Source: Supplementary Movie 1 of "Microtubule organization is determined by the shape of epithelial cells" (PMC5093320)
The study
The authors image microtubules and cell outlines in Drosophila epithelia, mainly the dorsal-lateral epidermis of embryos, and measure how microtubule organization and cell shape relate during development.

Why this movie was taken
It is the live counterpart of measurements made on fixed, tubulin-stained embryos. Living embryos, with no perturbation mentioned, express EB1-GFP (marks growing microtubule plus-ends, seen as comets) and shg-Cherry (E-cadherin, marks cell outlines). After a title card, one representative epidermal cell is shown for each of three ages: stage 12 (a), early stage 13 (b) and stage 15 (c). Left panel: merge, EB1-GFP green, E-cadherin red. Centre: EB1-GFP alone in gray; right: E-cadherin alone in gray (both dark on light). Blue numbers give, per time point, MTSD in the centre (spread of directions in degrees; lower means more aligned) and cell eccentricity at right (nearer 1 means more elongated). Spinning disk, projection of 2 planes 0.3 µm apart, one frame per 6.3 s, 56.7 s per cell. Scale bar 5 µm.

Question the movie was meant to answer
How are the paths of growing microtubule ends oriented in living epidermal cells at each age, and what is the shape of those cells?

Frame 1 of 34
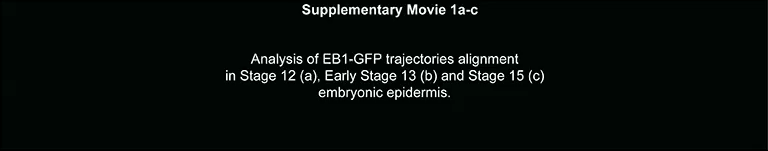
The system is the dorsal-lateral epidermis of the living Drosophila embryo, a single layer of epithelial cells joined near their apical surface by belts of E-cadherin, so shg-Cherry traces each cell's outline. Beneath that surface lies a microtubule network. EB1 binds the freshly polymerised cap of a growing plus-end and is lost as the lattice behind it matures, so each EB1-GFP comet reports a microtubule that is elongating, and its path gives the direction of growth; shrinking or paused microtubules stay unseen. In other work, epidermal cells lengthen along the dorsal-ventral axis from about germband retraction through dorsal closure, and their microtubules become aligned with that axis.

The three ages sample this period, asking whether growth paths become less scattered (lower MTSD) in cells that are more elongated (higher eccentricity). One plausible link is geometric: stiff polymers that meet the cortex at a steep angle tend to collapse, while those running along the long axis keep growing. Alignment could instead come from a polarity cue, or microtubules could themselves drive elongation; one unperturbed cell per age can show correlation, not cause.

No cell is visible yet: this frame is the title card, naming stages 12, early 13 and 15, so the tissue's state cannot be judged.

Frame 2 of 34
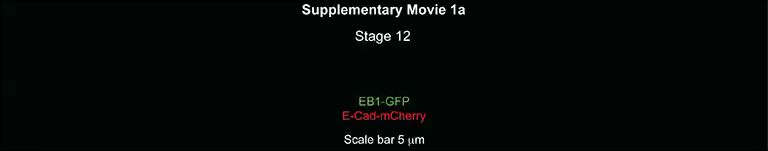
The epidermis is still not in view: this card only announces that the first cell comes from a stage 12 embryo, so nothing can yet be said about its microtubules or shape. Stage 12 is the youngest of the three ages and serves as the starting point. In other work, this is when the germband retracts and the epidermis is drawn around the posterior of the embryo, before dorsal closure stretches the lateral cells dorsoventrally.

If cell geometry sets microtubule direction, a cell that has barely elongated should offer growing plus-ends no favoured path, so EB1-GFP comets should run in many directions, with high MTSD alongside low eccentricity. Well-aligned comets in a nearly round cell would instead point to a cue independent of shape. These are expectations to test against the coming frames, not observations.

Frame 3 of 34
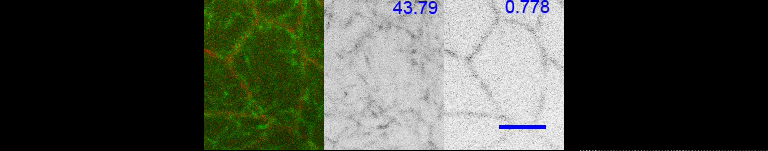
At stage 12 the epidermal cell is growing microtubules in many directions within a moderately elongated outline. EB1-GFP marks short, differently tilted comets, and the MTSD of 43.79° lies not far below the roughly 52° expected if directions were spread evenly, so alignment is weak. A single time point cannot show which way each comet travels.

The E-cadherin belt outlines a polygonal cell about 7.4 by 11.7 µm, with eccentricity 0.778. That corresponds to a length about 1.6 times the width, slightly more stretched than the eccentricity of about 0.7 reported for stage 12 (PMC7920549). If geometry guides growth, this degree of stretch seems to give only a slight bias.

EB1 signal is highest at the cell borders and falls steadily over the first 2–3 µm inward. Microtubules may start there, since in other work the minus-end protein Patronin sits mostly at cell boundaries in this tissue (PMC7920549), or plus-ends may follow the cortex; nuclear exclusion and surface curvature remain possible. Some border comets probably belong to neighbours. The junctional signal is faint and patchy, too noisy here to tell real gaps in E-cadherin from weak signal.

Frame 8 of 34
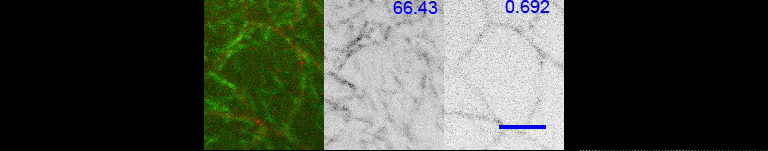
The stage 12 cell keeps renewing its growing plus-ends without settling on a shared direction. Over about 31 s the EB1-GFP comet pattern changes at nearly every time point. Ends in this tissue are reported to advance about 0.15 µm/s (PMC7920549), so each would move about 1 µm between images, and individual paths cannot be followed reliably.

The E-cadherin outline rounds up: one corner moves outward by a little over 1 µm while the opposite side stays put, the cell also shortens slightly, and its outlined area stays near 65 µm². Eccentricity falls from 0.778 to 0.651 before reaching 0.692, a length-to-width ratio of about 1.6 to 1.3–1.4. Near-constant area fits pulling by neighbours better than apical relaxation. Focal drift may contribute, because the junctions around the moving corner fade.

MTSD creeps from 43.79° to 47.32° as the cell rounds, which fits geometric guidance but is only a small change. The final 66.43° exceeds an even spread, yet the comets look no more disordered than before, so it probably reflects a poorly defined main direction or a noisy fit. Comets still concentrate near borders, some running along them, which suggests that growth starts at or follows the cortex.

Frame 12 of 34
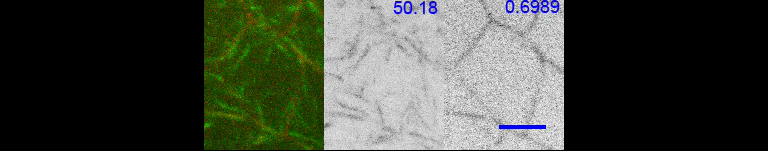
The stage 12 cell holds its shape while its growing plus-ends keep turning over, with still only weak directional bias. Over these 25 s the E-cadherin outline stays between 0.668 and 0.699 in eccentricity (about 1.35–1.4 times longer than wide), so the earlier rounding has stopped, although the corner that moved outward stays faint.

MTSD falls straight back to 44.59°, then runs 46.72°, 44.4° and 50.18°. The 66.43° value was therefore a passing outlier: comets that look similarly disordered now give values in the mid-forties, so it probably arose in the fit and not in the microtubules. MTSD also ends higher just as the cell is slightly more elongated, so my earlier reading that its small rise with rounding fits geometric guidance now looks unsafe: these fluctuations are probably measurement noise.

EB1-GFP comets repeatedly appear along the borders, at times tracing them, while the middle stays sparse. Growth starting from or guided by the cortex would spread directions around a polygonal outline, keeping MTSD high. Nuclear exclusion or surface curvature could also empty the centre.

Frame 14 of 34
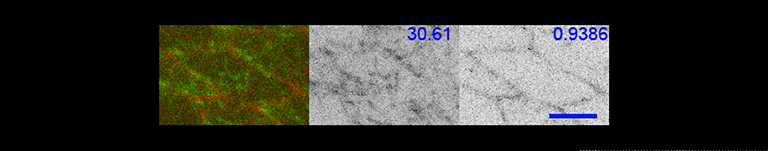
The early stage 13 cell is growing its microtubules with a clearer common bias inside a much longer, narrower outline. This is a different cell at an older age, so the step compares states and does not show one cell stretching. Its E-cadherin belt gives an eccentricity of 0.9386, about 2.9 times longer than wide, against roughly 1.3–1.6 at stage 12. MTSD is 30.61°, below every value from the stage 12 cell (43.79–66.43°), though single time points proved noisy there.

EB1-GFP comets line parts of the long borders, several tilted along the cell's long axis, while a dense cluster of short, less clearly oriented ends lies in the interior. If the cortex guides growth, long, near-parallel borders would align tips that a polygonal outline scatters, so elongation alone could lower MTSD. The pairing fits geometric guidance, but a polarity cue or microtubule-driven elongation would give the same result.

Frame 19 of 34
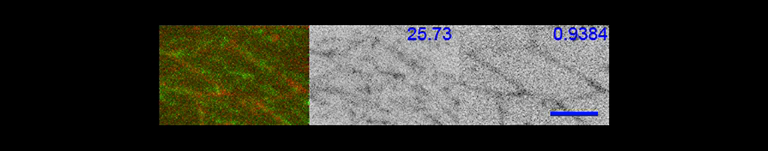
The early stage 13 cell keeps replacing its growing plus-ends, yet the new ones hold the same common bias. Over about 31 s the EB1-GFP comets are rearranged at nearly every time point and the dense interior cluster thins out, while MTSD stays between 25.73° and 30.61°, well below every stage 12 value. The lower spread is therefore not a single noisy reading. Because the alignment outlasts individual comets, something lasting probably guides growth: the cell's outline, existing microtubules or a polarity cue.

The E-cadherin belt barely changes, with eccentricity at 0.936–0.945 (about 2.8–3 times longer than wide). MTSD slips by about 5° with no matching elongation, so this drift may be only sampling noise or slow reordering within a fixed shape.

Comets still appear near the long borders, but a prominent streak now lies in the interior, tilted only modestly from the long axis. Aligned growth is thus probably not confined to ends running directly along the junctions.

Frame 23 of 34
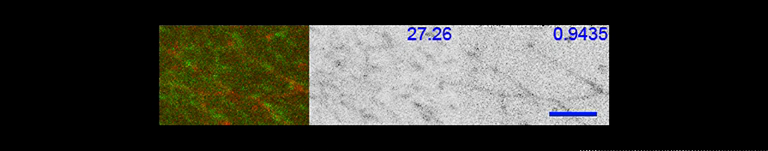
The early stage 13 cell has reached a steady state: its growing plus-ends turn over, but the alignment of growth and the cell's outline both persist. The interior EB1-GFP streak is no longer recognisable at the next time point, 6.3 s later, and other comets take its place. That microtubule end may have stopped growing or left the thin imaged layer, or simply advanced the 1 µm or so expected in that time and become one of the new comets. Even so, over these 25 s MTSD only wavers between 24.83° and 28.27°, with no trend. The earlier 5° decline has not continued, which favours sampling noise over slow reordering.

The E-cadherin belt stays about 2.8–3 times longer than wide (eccentricity 0.935–0.944), and MTSD does not follow these small shifts. Whatever guides growth therefore outlives single comet positions and is probably stable over a minute, as a fixed cell outline or pre-existing microtubules would be; a polarity cue remains possible. Two later bright comets lie close to junctions, where neighbouring cells may contribute.

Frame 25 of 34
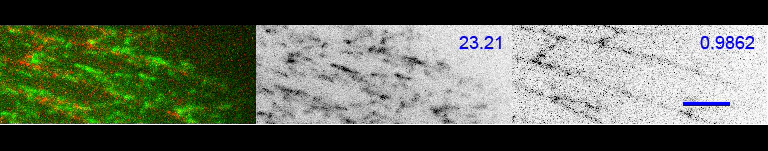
The stage 15 cell is growing its microtubules largely along one axis, inside an outline now drawn out to about six times its width (eccentricity 0.9862, against about 2.8–3 times at early stage 13). This is again a different cell, at an age when, in other work, dorsal closure has stretched the epidermis dorsoventrally. EB1-GFP comets form streaks nearly parallel to the long E-cadherin borders, in the interior as well as beside the junctions, and neighbouring cells share the direction.

MTSD is 23.21°, only slightly below the early stage 13 range (24.83–30.61°), although the length-to-width ratio has doubled. The streaks themselves look clearly more parallel than in the younger cell, so MTSD may understate the change, though the fainter comets of the younger cell exaggerate the contrast. One time point cannot settle this. Geometric guidance fits, but cells aligned across the tissue would also be expected from a shared polarity cue. Both signals fade toward one end, probably where the surface curves out of the thin imaged layer, so comets there may be undercounted and the exact cell length is uncertain.

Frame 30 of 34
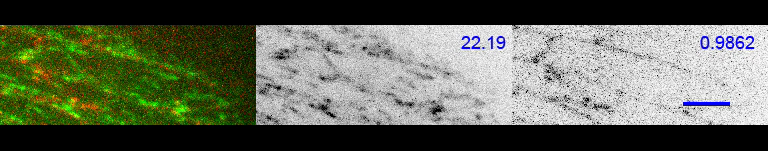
The stage 15 cell renews its growing plus-ends while holding them tightly to its long axis. EB1-GFP comets are rearranged at nearly every time point over about 31 s, yet MTSD stays within 21.14–23.21°. All six values lie below every early stage 13 reading, so the small drop holds for this cell. Between time points the comet pattern partly shifts by about 1 µm along the long axis, in both directions, so neighbouring ends probably grow opposite ways on parallel tracks.

Eccentricity reads exactly 0.9862 throughout, so the outline was probably measured once, and shape cannot be assumed constant. One long E-cadherin border keeps its line. The other breaks up from about 13 s: by 25 s its line has fallen to about a third of its starting contrast, with bright clumps beside it. That side may have tilted or folded out of the thin imaged layer, or E-cadherin may have regrouped; the movie cannot tell which.

A few ends still grow obliquely, and tilted streaks lie along the short junction closing one end at several time points. This weakly favours local guidance by the cortex, although a neighbour's comet or a shared polarity cue remains possible.

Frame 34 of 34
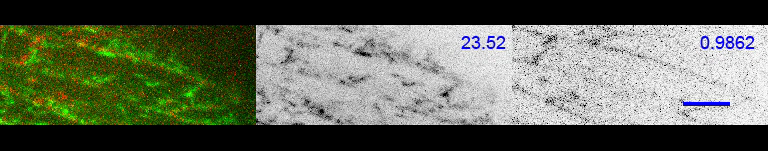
The stage 15 cell stays in its aligned steady state to the end: EB1-GFP comets are replaced at nearly every time point, yet MTSD stays between 21.78° and 23.52°, still below every early stage 13 value. The rise at the last time point is within sampling noise.

A few microtubules escape the bias. One comet lies almost across the long axis inside the cell, away from any junction, and is gone 6.3 s later; at the end, another lies along the short junction closing the cell. This adds some support for local cortical guidance, though the interior one shows that oblique growth also arises elsewhere. The short junction and one long border keep clear E-cadherin, but the other long border does not recover its line. Growth stays aligned meanwhile, so loss of that junctional signal from the imaged layer does not visibly disturb the microtubules.

Across the three cells, growth is less scattered where the outline is longer. MTSD drops mostly between stages 12 and 13, yet the comets look increasingly parallel at both steps, so this movie gives no firm sign that alignment levels off. The trend fits geometric guidance but cannot separate it from a polarity cue or microtubule-driven elongation.

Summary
In the embryonic epidermis, microtubules grow beneath an E-cadherin belt that outlines each cell, and EB1-GFP marks only their growing plus-ends. Three different cells were each followed for 56.7 s.

The stage 12 cell (frames 3–12) grew ends in widely scattered directions. MTSD was mostly 44–50°, with one passing reading of 66.43° at about 31 s that the comets do not explain. Eccentricity fell from 0.778 to 0.651 over the first half minute as one corner moved outward at nearly constant area, then held near 0.67–0.70.

The early stage 13 cell (frames 14–23) was about 2.8–3 times longer than wide, and MTSD stayed at 24.83–30.61°. The stage 15 cell (frames 25–34) was about six times longer than wide, with MTSD at 21.14–23.52°. One of its long E-cadherin borders lost most of its line from about 25 s, while growth stayed aligned.

Comets were rearranged at nearly every 6.3 s time point, yet each older cell kept its alignment throughout. A lasting guide therefore probably orients successive growth: cell outline, existing microtubules or a polarity cue.

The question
The movie answers largely. Growing ends are weakly oriented in the moderately elongated stage 12 cell (frames 3–12), clearly biased in the long early stage 13 cell (14–23), and mostly along the long axis in the very elongated stage 15 cell (25–34). The MTSD ranges of the three cells do not overlap, so the ordering survives the noise within each cell.

At 6.3 s sampling single paths can rarely be followed. In the stage 15 field the comet pattern nevertheless shifts about 1 µm along the long axis between time points, both ways, so ends probably travel in both directions. In the younger cells no such shift stands out clearly. With one unperturbed cell per age, shape and age change together, and the stage 15 eccentricity appears to be a single measurement. The movie therefore shows correlation and cannot say whether shape, a polarity cue or the microtubules themselves lead. In other work, changing microtubule dynamics or amount left their alignment at a given eccentricity unchanged (PMC7920549), which fits guidance by shape.

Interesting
1. MTSD drops nearly 20° between stages 12 and 13 but only about 5° more as the length-to-width ratio doubles. This looks like a floor, yet the orientation order of the EB1 signal (0 random, 1 parallel) rises from about 0.2 to 0.3 to 0.5, so the apparent levelling may come from the measure. A published geometric formula (PMC7920549) would also predict continued narrowing, to a calculated spread of about 35° and then 26°. Confidence is low with three cells and a fainter stage 13 image. Plotting both measures against aspect ratio in many cells, with simulated noise, would test this.

2. Stage 12 comets favour the borders and leave the centre sparse (frames 3–12). Microtubules may start at the borders, where the minus-end protein Patronin is mostly found (PMC7920549), the cortex may guide growth, or the nucleus may exclude them. The pattern is clear, its cause uncertain. Deeper stacks with minus-end and nuclear markers, and single-cell EB1 labelling to remove neighbours' comets, would separate these.

3. In the stage 15 cell, streaks lie along the short end junction (frames 26–30 and 34), against the main bias. Cortex may redirect ends locally. Confidence is low here, but a companion movie from the same study, sampled every 2.7 s, marks ends that turn to run along the cell boundary and others that collapse there, at all three ages. Rounding cells by laser release, with polarity intact, would test whether shape overrides a tissue-wide cue.

